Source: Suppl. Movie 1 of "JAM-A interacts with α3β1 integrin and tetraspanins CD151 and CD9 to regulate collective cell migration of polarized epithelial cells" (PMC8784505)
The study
The authors use MDCKII cells (a dog kidney epithelial line) carrying a doxycycline-inducible shRNA against JAM-A, a cell-cell adhesion receptor. They film cells moving alone or within a sheet, and test what JAM-A does in each case.

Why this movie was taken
It is the control for the single-cell assay. The cell received no doxycycline, so the shRNA is not induced. Cells were plated sparsely on matrix-coated glass (probably collagen-I, as in the matching figure; the movie caption does not say). The cell expresses LifeAct-mCherry (red), which labels F-actin. Left: original video. Right: the same cell in grey, analysed with the ImageJ plugin TrackMate; the purple circle is the blob used to track the cell and the yellow line is the motility path, already drawn in the first frame. Confocal z-stacks every 10 min for 10 h. No clock or scale bar is visible in the frames supplied.

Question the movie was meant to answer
How does an isolated control cell move, and how far, over 10 h?

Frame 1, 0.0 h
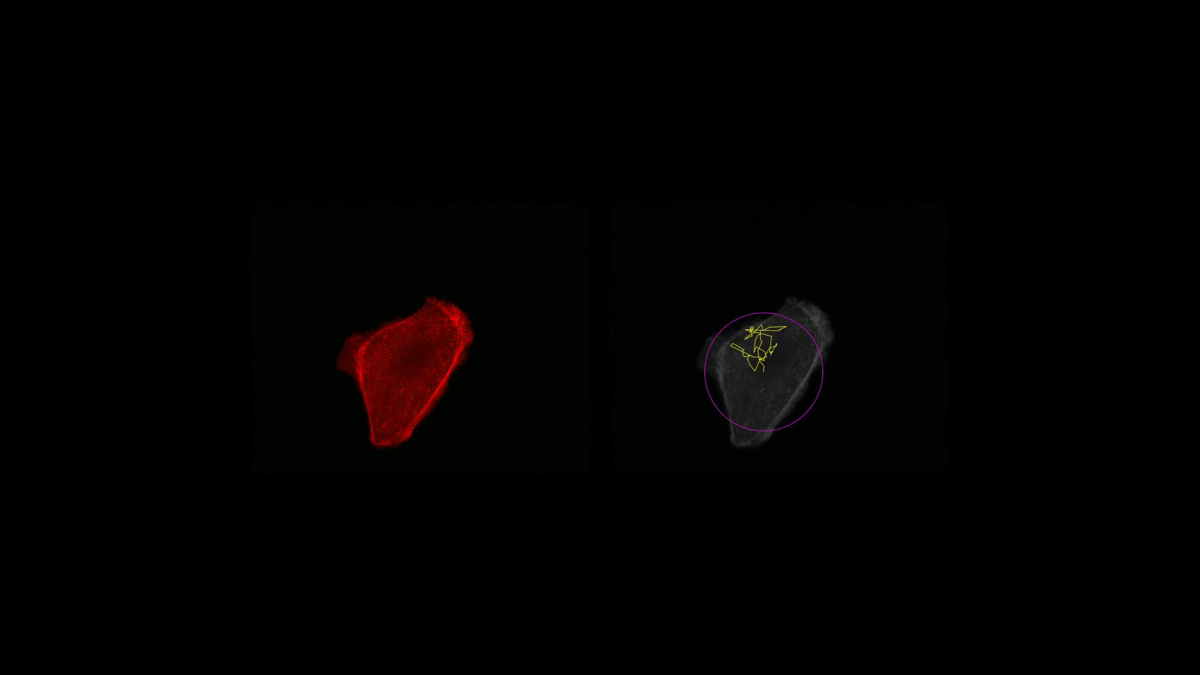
This is a lone kidney epithelial cell that still has its JAM-A, spread on matrix with no neighbours to adhere to. In crawling cells generally, Rac- and Arp2/3-driven actin branching pushes out thin lamellipodia, integrins grip the matrix, and myosin II pulls on actin bundles to retract the rest. Travelling far requires one protrusion to dominate long enough to become a stable front. In a sheet, JAM-A sits at cell-cell contacts; here it has no partner cell to bind, so the assay asks what it does for motility in the cell on its own. This uninduced cell sets the baseline.

At the start the cell is well spread but has not settled on one front. LifeAct marks thick F-actin bundles along its long, fairly straight sides, which are probably contractile cables under tension between adhesive corners. Beyond these cables, a thin, actin-poor sheet extends from one flank, while a broader, ruffled, actin-rich margin lies at the opposite shoulder; a smaller rim caps the narrow end. These look like competing lamellipodia, though one frame cannot show which are advancing. The dimmer centre is probably the nuclear region. The pre-drawn track doubles back repeatedly within about half a cell's width, forecasting restless movement with little net travel, although shape changes also shift the tracked centre.

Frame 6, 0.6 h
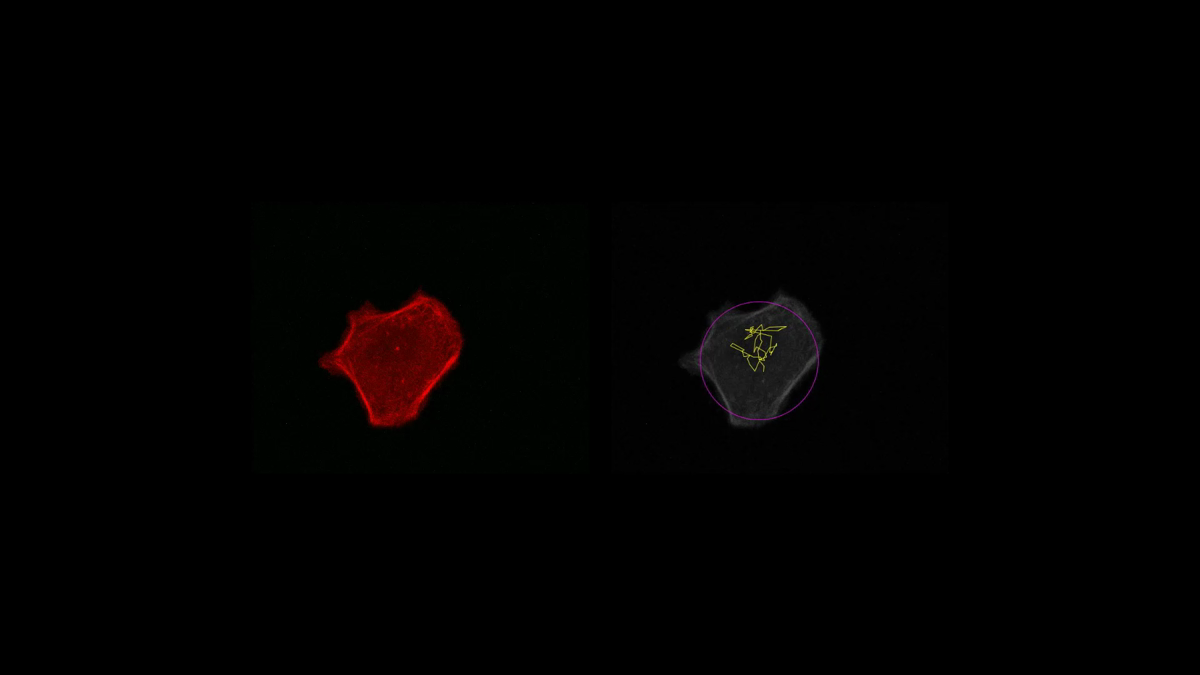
The balance tips toward the thin-sheeted flank, but the cell splits its pushing there instead of building one broad front. The original sheet did not simply grow: its outer part was lost while the actin-bordered body filled much of its place. New protrusions then spread from this region and by now form two separate lobes.

Between the lobes, the margin is drawn into a concave arc lined by an F-actin bundle. This shape supports the earlier idea of contractile cables strung between adhesive corners, with myosin II probably holding back the edge between two sites of Arp2/3-driven growth.

Meanwhile the narrow end pulled in toward the body, mostly early and then slowing, probably as adhesions there released. The ruffled shoulder also drew in slightly, so it is not advancing as a front in this interval. The cell has become shorter and wider. The tracked centre has moved only about a twelfth of a cell length, but the dim, probably nuclear region has shifted further, roughly a seventh, toward the flank with the lobes, so the cell body is probably moving that way and not only changing shape.

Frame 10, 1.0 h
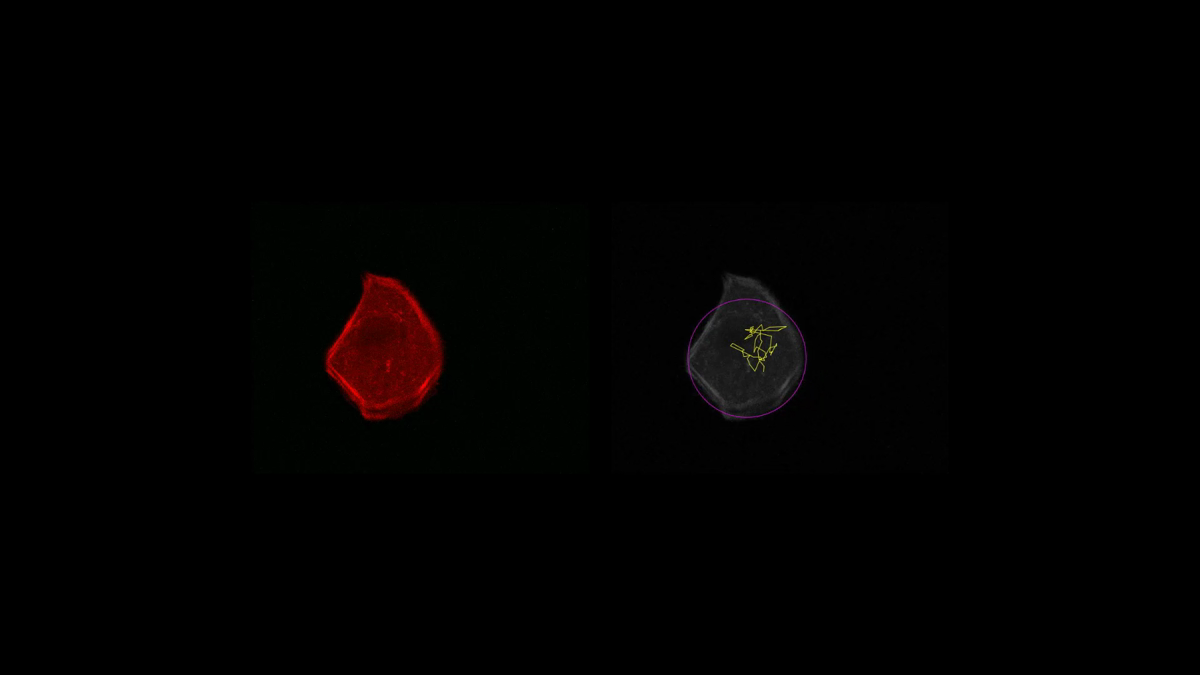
The cell gives up its two-lobed layout and commits, briefly, to one protrusion, which then narrows instead of becoming a broad front. A thin, actin-poor sheet first filled the concave edge between the upper lobe and the ruffled shoulder, so the shoulder joined this front, while the other lobe withdrew to an adhesive corner. The new protrusion kept advancing, but its flanks drew in until it tapered to an actin-edged tip.

F-actin bundles now line nearly the whole outline, and the former shoulder has drawn in to a smoother side. Myosin II contraction along these bundles probably squeezes the front as it extends. The doubled bundles and the second rim at the opposite end are probably not structures: around 0.9–1.0 h the inner actin spot is split in the same direction, as expected if the field shifted during the z-stack, so the apparent dip of that end cannot be read as growth or contraction.

The cell has repolarised within half an hour, while its tracked centre shifted less than a tenth of a cell length. The dim, probably nuclear region has continued toward the flank that bore the lobes, by roughly another seventh of a cell length.

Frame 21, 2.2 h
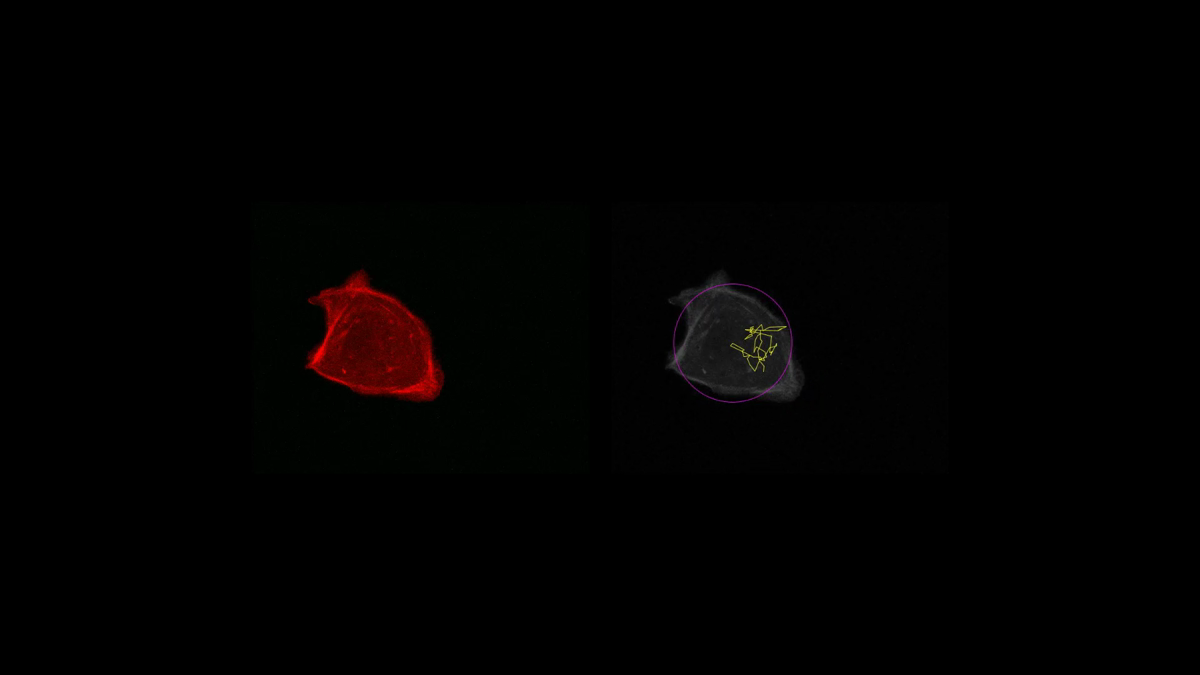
The cell abandons its single protrusion, compacts, then pushes out again at several corners without choosing a front. First it draws in: the tapered tip blunts into an actin-rich cap and the spread area falls by roughly a tenth by 1.9 h. From about 1.4 h a small lobe grows beyond the actin bundle at the side corner. The edges flanking it turn concave, and by 2.0 h it has sharpened to a point, probably an adhesion held under tension by the bundles that meet there.

The last 20 minutes or so bring the fastest change. A thin sheet spreads past the old side bundle near the former tip, ending in a spike beside a second small lobe, while a broad actin-rich lobe emerges on nearly the opposite side. Rac-driven growth is probably restarting at several sites, so their pulls largely oppose each other. The tracked centre has moved only about a seventh of a cell length since 1.0 h, and the probable nuclear region about a tenth, still in the direction it has been going since the start.

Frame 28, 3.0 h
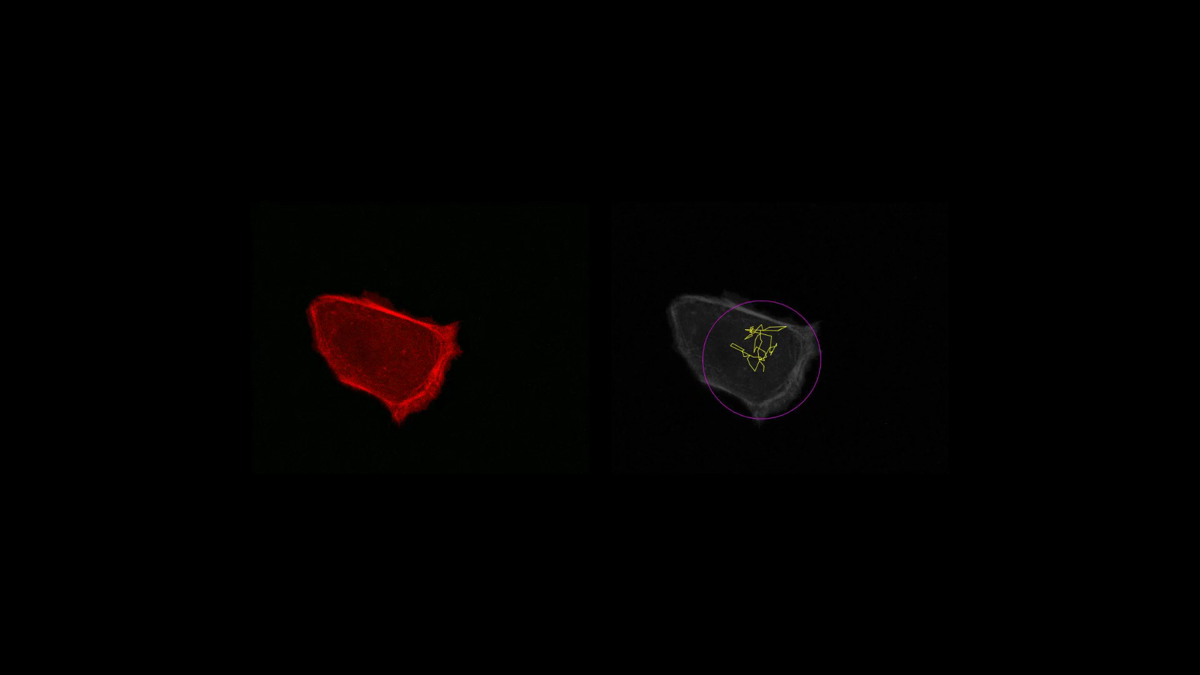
The cell ends the contest between opposite sides: the actin-rich lobe becomes a broad front, but the far end stays anchored, so the cell stretches more than it travels. First the thin sheet filled the concave gap between the spike and the pointed side corner, while the small lobe beside the spike withdrew. That corner then pulled inward, probably as its adhesion gave way. Meanwhile growth spread from the opposite lobe along the whole adjoining side, making a ruffled rim that was widest around 2.9 h.

By now the middle of this rim has drawn in, leaving two pointed corners joined by a dense F-actin band. The long upper flank has straightened along a thickened bundle, probably under myosin II tension, although a small sheet protrudes beyond it. Contraction seems to be reining in this front, as it did earlier ones.

The tracked centre moved about a fifth of a cell length, mostly from 2.4 to 2.7 h, but it sits toward the actin-bright front, so it probably overstates how far the body moved.

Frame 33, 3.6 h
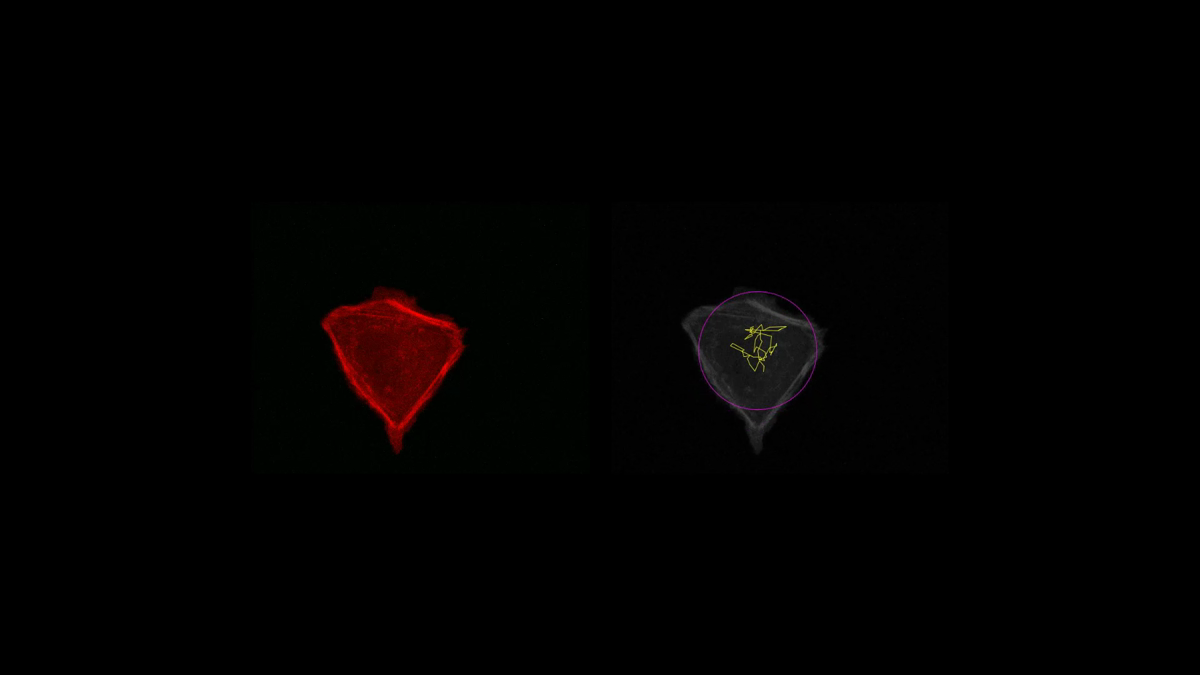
The broad front fails and the cell becomes a three-cornered shape pulled in opposing directions. The ruffled rim thinned as a small lobe flared at its upper corner; by 3.4 h the lobe was shrinking and the side had become a straight F-actin bundle. This supports contraction reining in the front, with branching probably fading there too. Growth persists at the lower corner, which put out a blunt sheet, sharpened, then lengthened into a narrow, actin-poor process. The bundle junction behind it advanced as well, so this is real extension, not just a tail left by retraction.

On the opposite flank, the small sheet pushed the margin outward. A new bundle formed along the bulge, while the old cable was left inside and is now faint and broken, probably disassembling after losing its load. The far end, anchored until now, slid inward, so its adhesions are probably yielding. As it yields, the body catches up: the dim, probably nuclear region moves about an eighth of a cell length away from that end, and the outline shifts the same way. The tracked centre drifts back less than a tenth of a cell length, so here it misses a real step.

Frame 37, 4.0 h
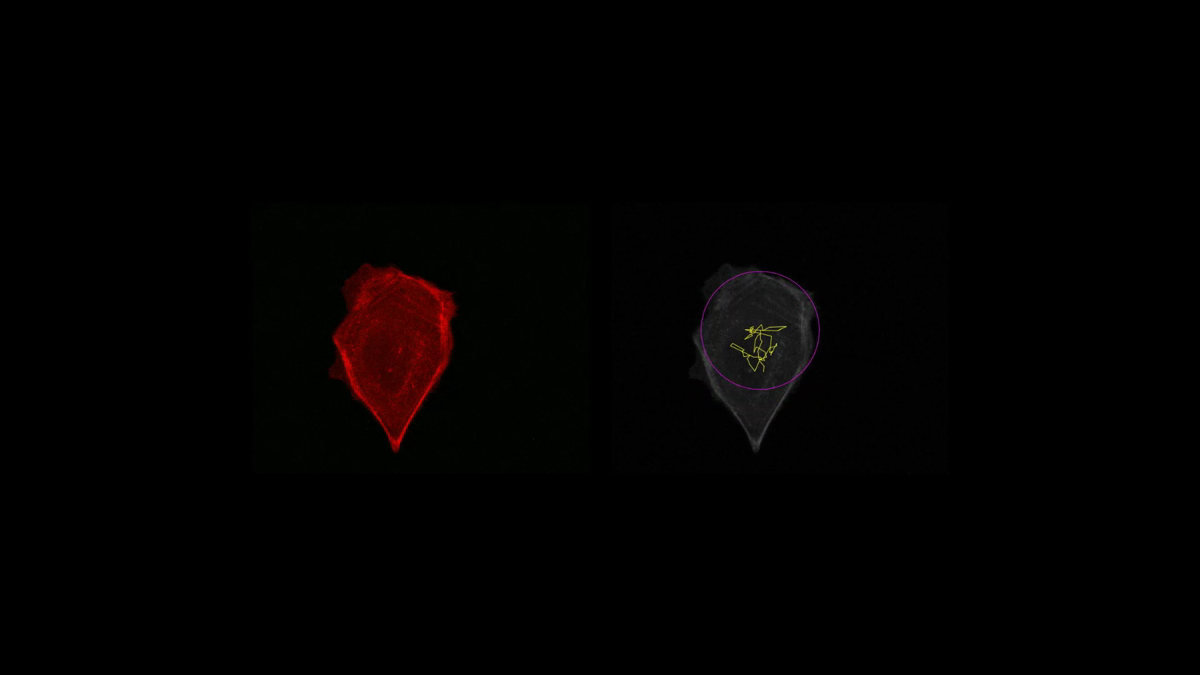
The cell shifts its pushing to the upper flank and stretches along a new axis, with the lower corner now acting more like an anchor than a second front. The small sheet spread over the old cable fastest in the first ten minutes, then more slowly. The cable was left inside and had faded to thin strands by 4.0 h, again suggesting disassembly once growth passes it. A new F-actin bundle now lines one half of this front, while a thin, actin-poor sheet continues beyond the other half, so contraction is probably confining growth to that side.

The two side corners drew inward and the cell narrowed. The lower process did not lengthen further: the flanking bundles advanced and converged near its tip, which stayed in place. A small new lobe also appears on one flank, so polarity is still incomplete.

The tracked centre moved about an eighth of a cell length toward the new front, but the dim, probably nuclear region has barely moved since 3.7 h. With the lower end fixed and the spread area up by about 15%, this is mostly stretching and spreading, not travel.

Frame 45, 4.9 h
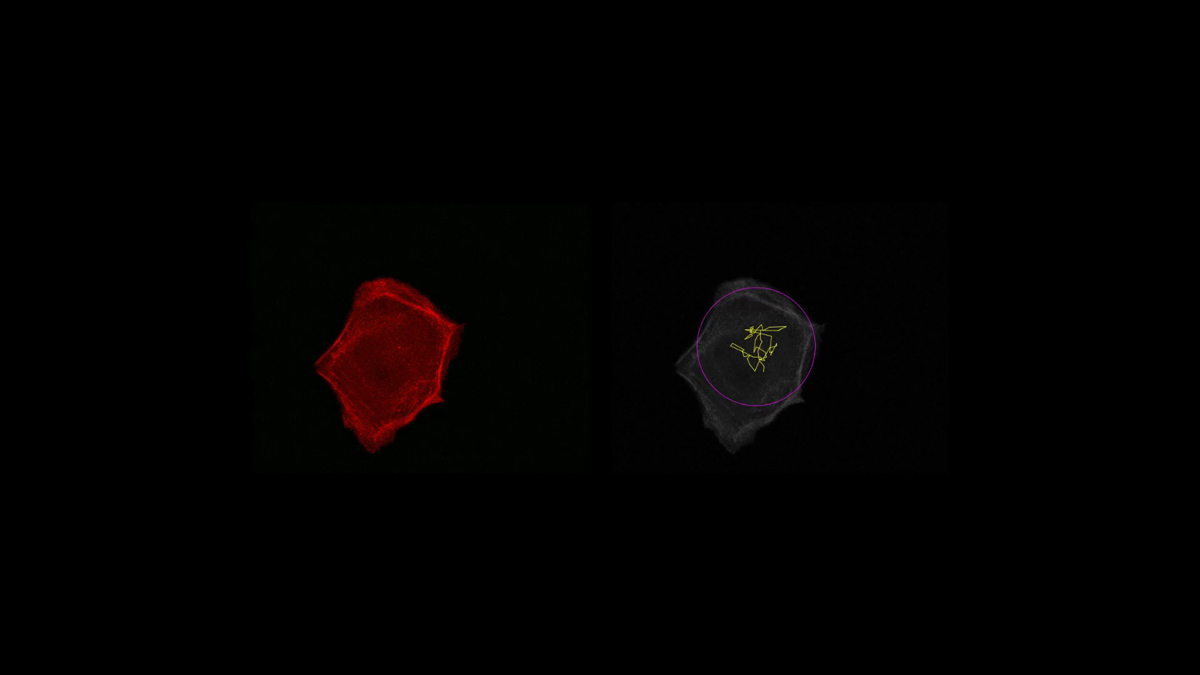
The cell drops its stretched axis and relaxes into a five-cornered shape, with growth again spread over several sides. The small flank lobe won first: by 4.4 h it had become a broad, actin-rich arm. Meanwhile the upper sheet narrowed to a spiky corner and the lower tip blunted and pulled in, so that anchor was short-lived. The arm then stopped advancing. By 4.6 h it had sharpened between concave, bundle-lined edges, again suggesting that contraction turns a protrusion into an adhesive corner.

From about 4.7 h, growth restarts at the lower end, first as ragged spikes, then as a sheet. The upper end still carries a ruffled rim beyond its actin arc, but its margin has been drawing in since about 4.3 h, so it ruffles without advancing. One lower side corner also flares out, and a straight F-actin bundle now joins it to the corner above, probably re-forming as tension builds between new adhesions.

With the lower end advancing while the upper end withdraws, the tracked centre and the outline move just under a tenth of a cell length toward the lower end, and the probable nuclear region shifts slightly the same way. This is a small step of real travel, not two ends pulling against each other.

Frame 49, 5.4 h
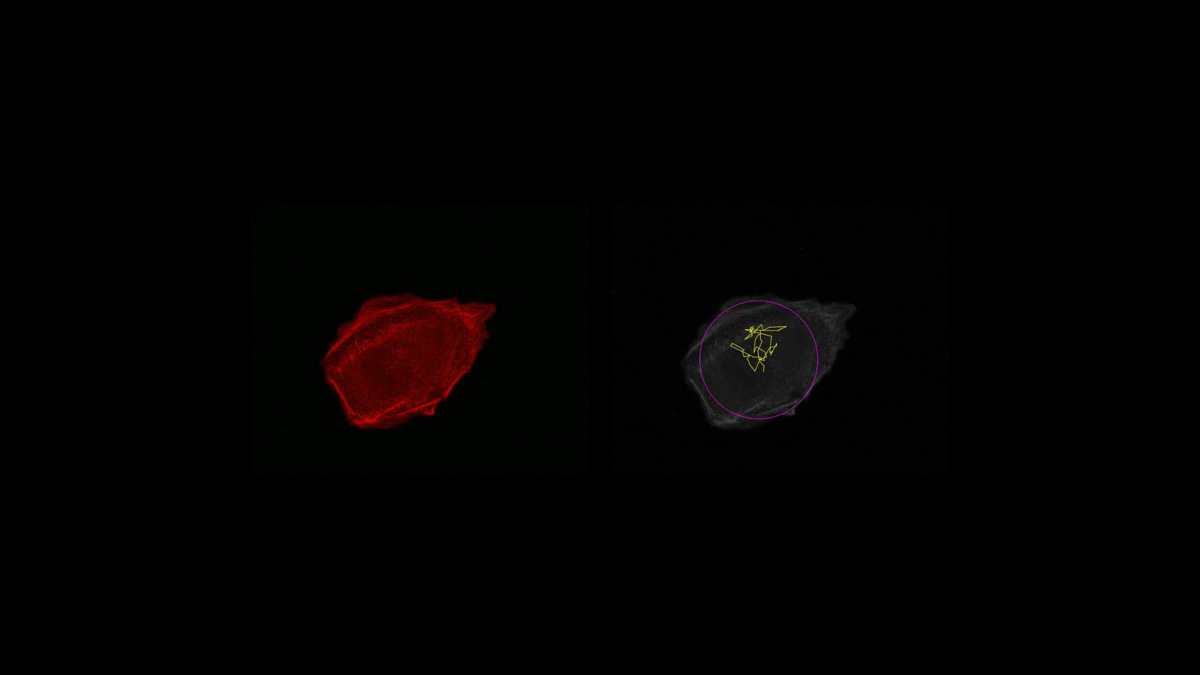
The cell drops its growing lower end and re-elongates toward the former upper side corner, so its polarity axis swings again. The restarted growth below was brief: by 5.1 h its sheet was ragged and spiky, and it then blunted and pulled in, fastest in the last ten minutes, probably as adhesions let go. The margin opposite drew in more steadily.

Meanwhile a thin sheet spread past the side bundle, which had seemed to be re-forming under tension. That bundle instead broadened into a diffuse band and by 5.4 h was only faint inner strands, supporting the idea that cables disassemble once growth passes them. This advance then narrowed into a pointed, actin-ribbed process, as earlier fronts did. Long F-actin bundles now run along the flanks, roughly in line with it, probably carrying tension along the new axis.

The tracked centre moved less than a tenth of a cell length, and not toward the tip, so the cell again reshapes more than it travels.

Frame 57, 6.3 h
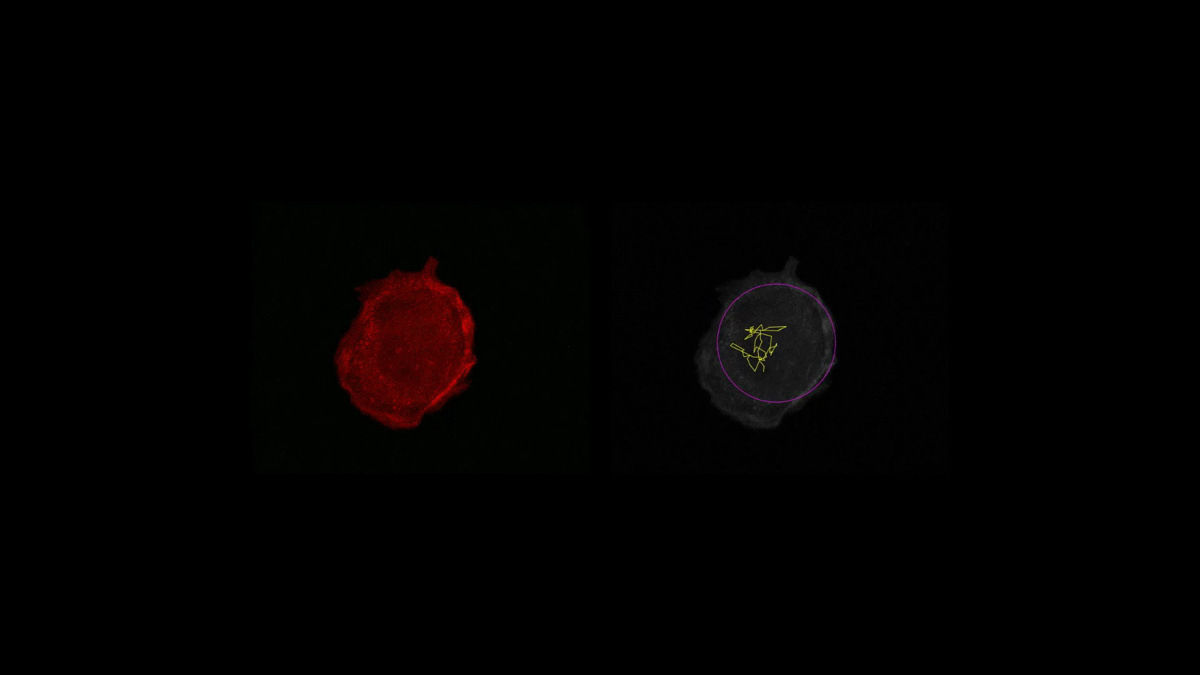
The cell drops its elongated shape and becomes nearly round, taking apart most of its straight cables. The pointed process is gone by 5.7 h, replaced by a ruffled rim at that end, while a small corner on the lower flank pushes out until about 6.0 h and then blunts. By 6.0 h the paired bundles on the upper flank have broken into a diffuse mesh, and the bundle at the far end shrinks and then disappears. Straight, cable-lined edges become convex as this happens, as expected if tension between adhesive corners is falling. The cell stays broadly spread, so this is not mitotic-style rounding.

Pushing shifts to the upper side: a thin lobe appears by 6.0 h, the margin fills out by 6.2 h, and a spike and ragged sheet then emerge. One strong bundle remains on the lower flank, with a small sheet beyond it.

The tracked centre moved about a seventh of a cell length, mostly from 5.7 to 6.0 h. The dim central region seems to shift the same way, so some of this is probably real travel.

